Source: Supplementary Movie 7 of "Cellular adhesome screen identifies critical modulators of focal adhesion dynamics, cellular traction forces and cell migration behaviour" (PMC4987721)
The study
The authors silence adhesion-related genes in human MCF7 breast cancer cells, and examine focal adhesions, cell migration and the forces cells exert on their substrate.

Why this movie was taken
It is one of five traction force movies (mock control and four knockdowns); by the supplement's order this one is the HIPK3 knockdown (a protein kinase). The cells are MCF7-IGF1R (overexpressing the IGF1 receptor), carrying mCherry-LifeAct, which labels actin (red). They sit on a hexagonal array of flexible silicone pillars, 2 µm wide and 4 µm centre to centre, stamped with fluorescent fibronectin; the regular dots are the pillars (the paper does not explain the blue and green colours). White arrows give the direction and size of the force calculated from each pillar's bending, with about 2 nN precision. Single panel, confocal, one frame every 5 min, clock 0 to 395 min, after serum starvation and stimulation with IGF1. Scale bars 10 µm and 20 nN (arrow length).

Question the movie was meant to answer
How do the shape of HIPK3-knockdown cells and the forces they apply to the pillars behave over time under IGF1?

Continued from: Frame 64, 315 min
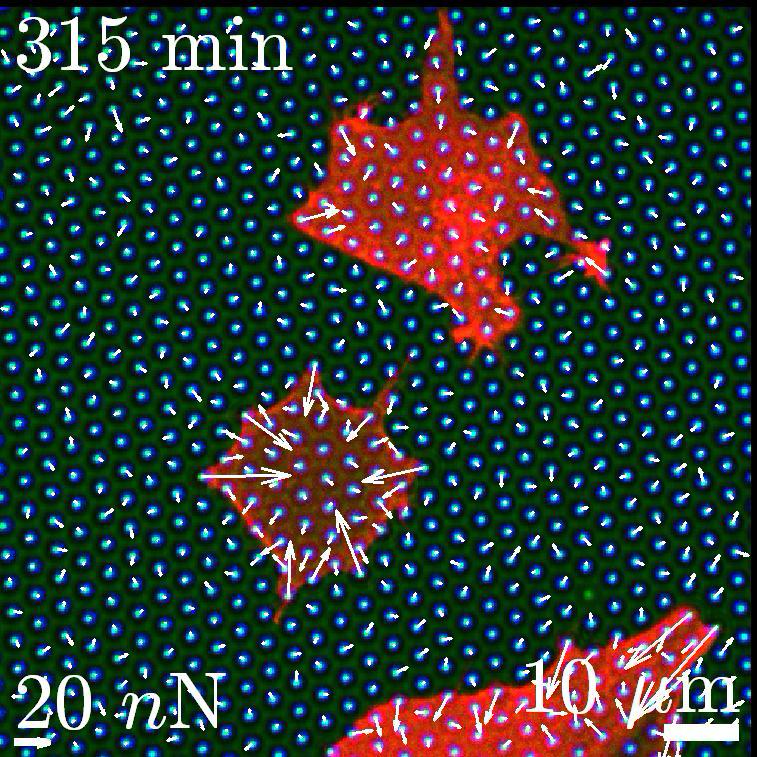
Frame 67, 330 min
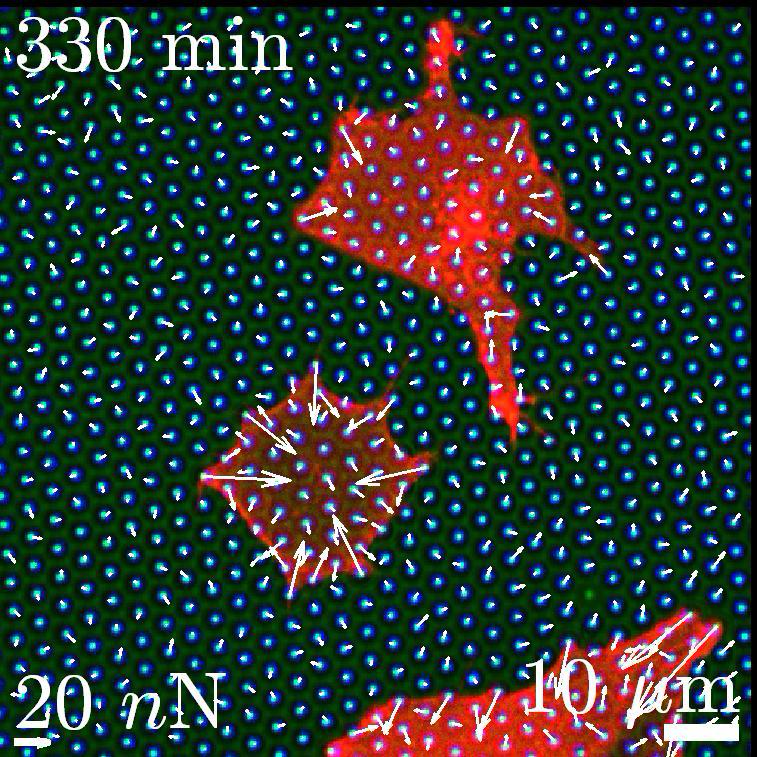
The upper cell makes its lower foot its main outlet, then loads the base of the new arm. The foot's spiky edge gives way to a narrow, LifeAct-rich arm that adds roughly 11 µm by 320 min. The arm keeps that length, with filopodia at its tip, while its base pillars bend inward by about 14–17 nN by 325–330. Here protrusion precedes loading, so a load-first order is not a rule; young adhesions probably couple to myosin-tensed actin behind the advancing tip.

The right tuft lasts until 320, then collapses to a fibre that still tugs its end pillar at about 14–15 nN, so losing the tuft does not break the adhesion. The top spike shortens, then regains an actin-rich head by 330, weakening the idea that the arms simply compete for actin. The upper-left shoulder tightens to about 22–23 nN.

The rounder cell loses its lower-left process but not the grip behind it, and its right corner rises from about 35 to 40 nN, better matching the left tip's roughly 50 nN. The cell bodies still do not migrate.

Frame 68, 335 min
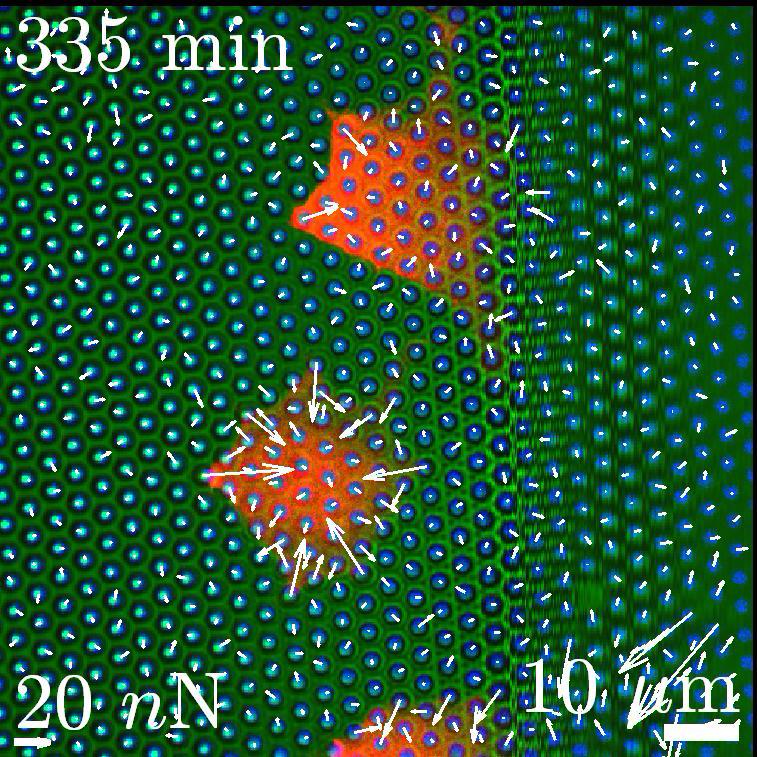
The cells keep their pattern of contraction, and nothing here shows a real change of shape. The upper cell's right side and lower arm fade from view while its left part looks brighter, but focus has shifted unevenly across the field, so this cannot be read as retraction or actin redistribution. Its left corner still pulls at about 22 nN, its shoulder eases only slightly to about 20 nN, and the pillars at the base of the hidden lower arm still lean inward, which argues against abrupt detachment there.

The rounder cell likewise holds about 50 nN at its left tip and 33 nN at its top. Its right corner still pulls at about 36 nN although its actin is barely visible, so integrin adhesions and myosin tension probably persist; the small decline there may be measurement error. Its brighter centre probably reflects a different focal plane. The third cell's large forces lie in the degraded region and are weaker evidence.

A disturbance of this kind recurs here and appears in the mock-control movie too, so it is not a sign of a cellular or IGF1 response.

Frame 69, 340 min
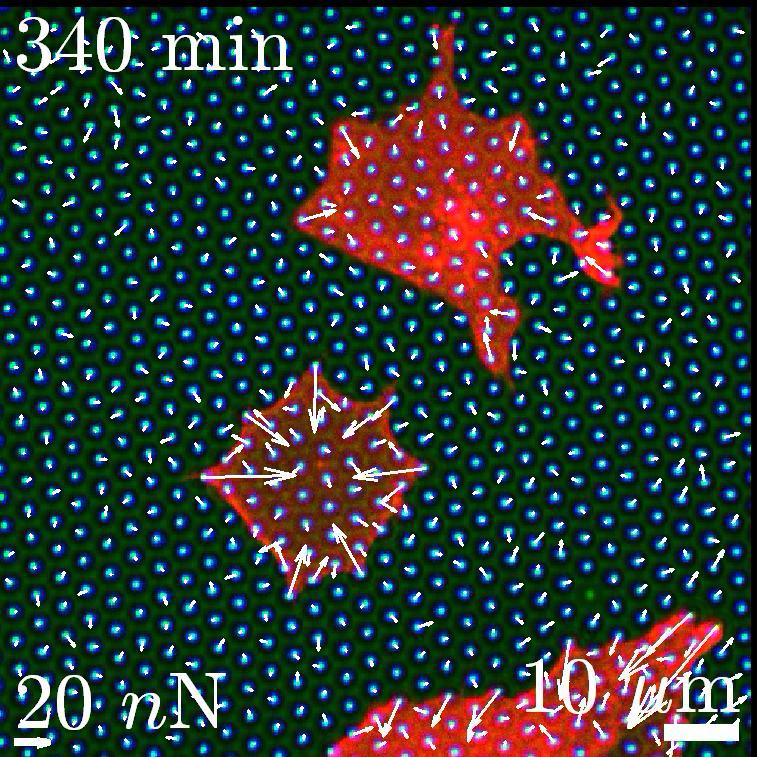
The upper cell has probably withdrawn its lower arm and restarted protrusion at its right tip, again without giving up the grip at either place. Compared with 330 min, the long lower process is now a compact foot with only a short filopodium. The pillars at its base still bend inward by about 12–14 nN, so adhesions that matured behind the old tip apparently outlasted it. The right fibre ends again in a branched, LifeAct-rich tuft whose end pillar pulls inward by about 16 nN, consistent with actin polymerisation renewed at an adhesion already under load. The defocused 335 min frame hides the order of these two changes.

With focus restored, the rounder cell shows its dim centre, bright rim and similar corner forces (about 50 nN at its left tip), confirming that its brighter centre was a focal effect. The third cell's strong forces persist beneath a clearly visible actin-rich corner, so that pulling was real. No cell body has migrated.

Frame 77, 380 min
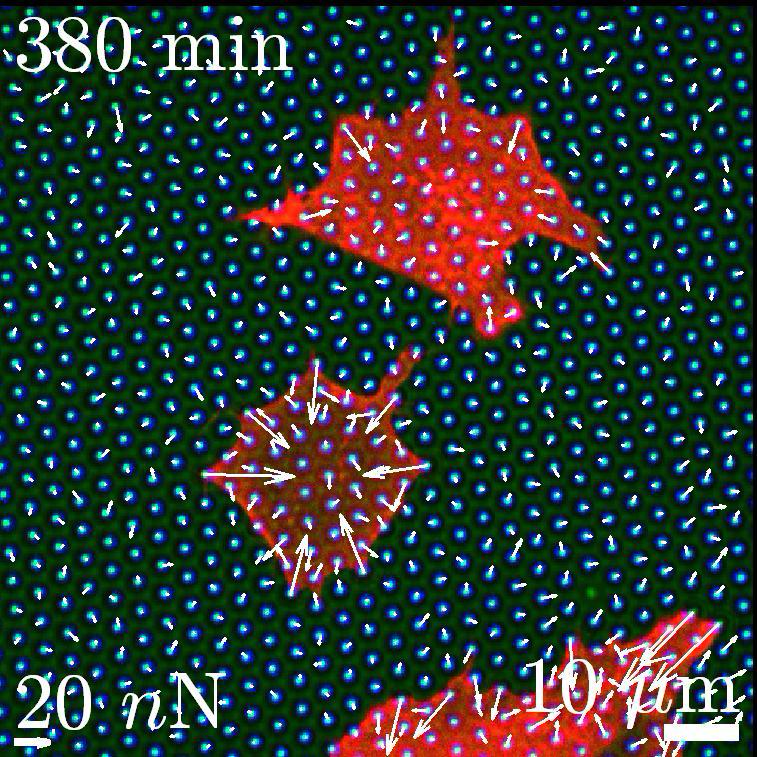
The upper cell's left corner, its steadiest anchor for over six hours, now becomes a site of protrusion. Its pull rises from about 22 to 26–31 nN between 350 and 375 min. By 380 it eases to about 18 nN as a spiky, LifeAct-rich tip reaches roughly 8 µm beyond it, here with loading before protrusion. The cell body has not followed.

The lower foot detaches in part: its outer pillar is pulled harder, to about 25 nN at 345, then is released by 355 as the foot shortens by about one pillar. Contraction probably overcame that adhesion, so the grip that outlasted the arm was only partly durable. The right tuft collapses, but the thin fibre behind it does not return: by 345–365 min the membrane between it and the body has filled into a broad wedge, its end pillar still bent by about 8–18 nN, so this site turns from fibre into spread cell. The top arm regains an actin-rich head at 355 and the left shoulder a brief tuft at 370; both are gone within five to ten minutes.

The rounder cell sends a thin process toward the upper cell. At 360 faint strands nearly bridge the gap, though contact is uncertain. The process thickens by 365, retracts by 370–375 and regrows by 380, while the main corner forces change little.

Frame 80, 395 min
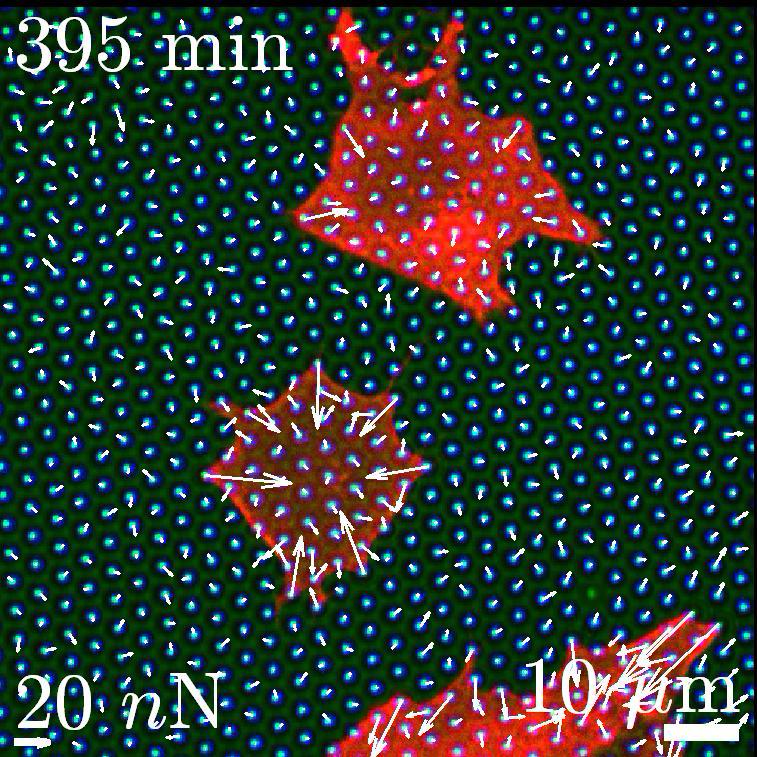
The upper cell switches its protrusion from the left corner to the shoulder above it. The left arm reaches about 15 µm by 385 min, with a branched, LifeAct-rich head and a long filopodium, then collapses by 390. Its corner pillar relaxes to roughly 8 nN while the arm is long and recovers to about 17 nN by 390 and 29 nN by 395, so withdrawal restores tension at an anchor that was never fully lost.

The shoulder, its pillar already pulled by 20–25 nN, sprouts by 385, becomes a spiky tuft by 390, and by 395 is a long arm linked to the thickened top arm by an actin-rich arc. Repeating the 295 min bridge, this suggests concave edges can fill between neighbouring arms. One arm failing as another grows again fits competition for actin, but is not proof. The lower foot withdraws another 2–3 µm, and the right wedge's end pillar slackens to about 8 nN, while the cell's centre stays within about 2 µm of its starting place, so this is not migration.

The rounder cell keeps its load balance, near 48 nN at its left tip, as thin processes come and go. The paper's mock-control cell also sends out roving spiky arms, spreads and becomes an angular polygon with corner traction, so neither behaviour here can be assigned to HIPK3 loss.

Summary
These MCF7 cells hold fibronectin-capped pillars at a few corners. Pillars there bend inward, as expected when integrin adhesions transmit myosin II tension through actin. Edges between corners mostly carry less load.

The upper cell keeps its left corner throughout, but not at constant load: about 33–38 nN in the first 35 min, near 20 nN from about 90 to 290 min, about 30 nN at 350–375, then 8 nN at 385 and 29 at 395. LifeAct-rich, spiky protrusions move around its other sites: the top (95–175 min and later), right (170–220, 255–280, 315–345), left shoulder (290), lower foot (200–205, 315–330), left corner (380–385) and shoulder again (385–395). Most collapse within 5–30 min. Some tips gain load and become temporary anchors; others are released.

The rounder cell protrudes less and builds tension. By 85 min it is angular, with corner pulls near 25 nN; by 250 min it is a polygon whose left tip pulls about 50 nN and stays there. Its top, right and lower-left corners keep loading until about 345 min, to roughly 35–40 nN. The third cell, partly in view, pulls hardest.

All three cells also spread: the upper from about 610 to 850 µm² and the rounder from about 395 to 545, while the third's visible area roughly doubles by 260 min. The bodies of the two fully visible cells stay within about 2 µm of where they began, so they enlarge their footprint without migrating.

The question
The movie answers descriptively but does not isolate a HIPK3 effect, so the answer is partial. The cells spread and stay contractile, with forces concentrated at corners. Shape and force follow two courses: the upper cell keeps remodelling its arms under moderate corner loads, usually 10–30 nN (0, 250, 330 and 395 min), while the rounder cell becomes angular and adds loaded corners (0, 85, 250, 340).

The paper's mock-control movie shows one cell that also sends out roving spiky arms, doubles its area (about 740 to 1,520 µm²) and becomes an angular polygon whose corner pulls reach roughly 40 nN. None of these behaviours is therefore peculiar to the knockdown, and one control cell against three cannot settle differences of degree. Knockdown is not measured in these cells and stimulation is not marked. Disrupted frames weaken 30 and 335 min; the control has similar ones at other times, so they do not date IGF1 addition.

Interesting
1. Loaded corners sometimes precede protrusion (right corner 185–195 min, left corner 350–380). Tensed adhesions might locally recruit Rac or formin activators. Confidence is low: the lower arm unloaded before its 200 min burst and loaded after extending at 320, and the left shoulder's load did not clearly rise before its 290 min tuft. Test: image paxillin and a Rac sensor with forces, and inhibit myosin acutely.

2. Actin-rich arcs link the left shoulder and top arm of the upper cell (295–300 and 395 min). They could be sideways-sweeping protrusions that fuse, filling concave edges. The arcs are clear; fusion is uncertain. Test: image a membrane marker in three dimensions at intervals of seconds.

3. Many pillars under the rounder cell appear to bend outward, most strongly while it is roundest (0–45 min). This could be pulling toward cortical actin, pushing by the body, or an apparent image shift: in the RAC2-knockdown movie a rounded, drifting cell carries such a ring with it, some of it on pillars outside its edge. Confidence that the arrows are not random is high, but their cause is open. Test: image pillar bases and tips together in three dimensions, and measure cell height as cells round and spread.

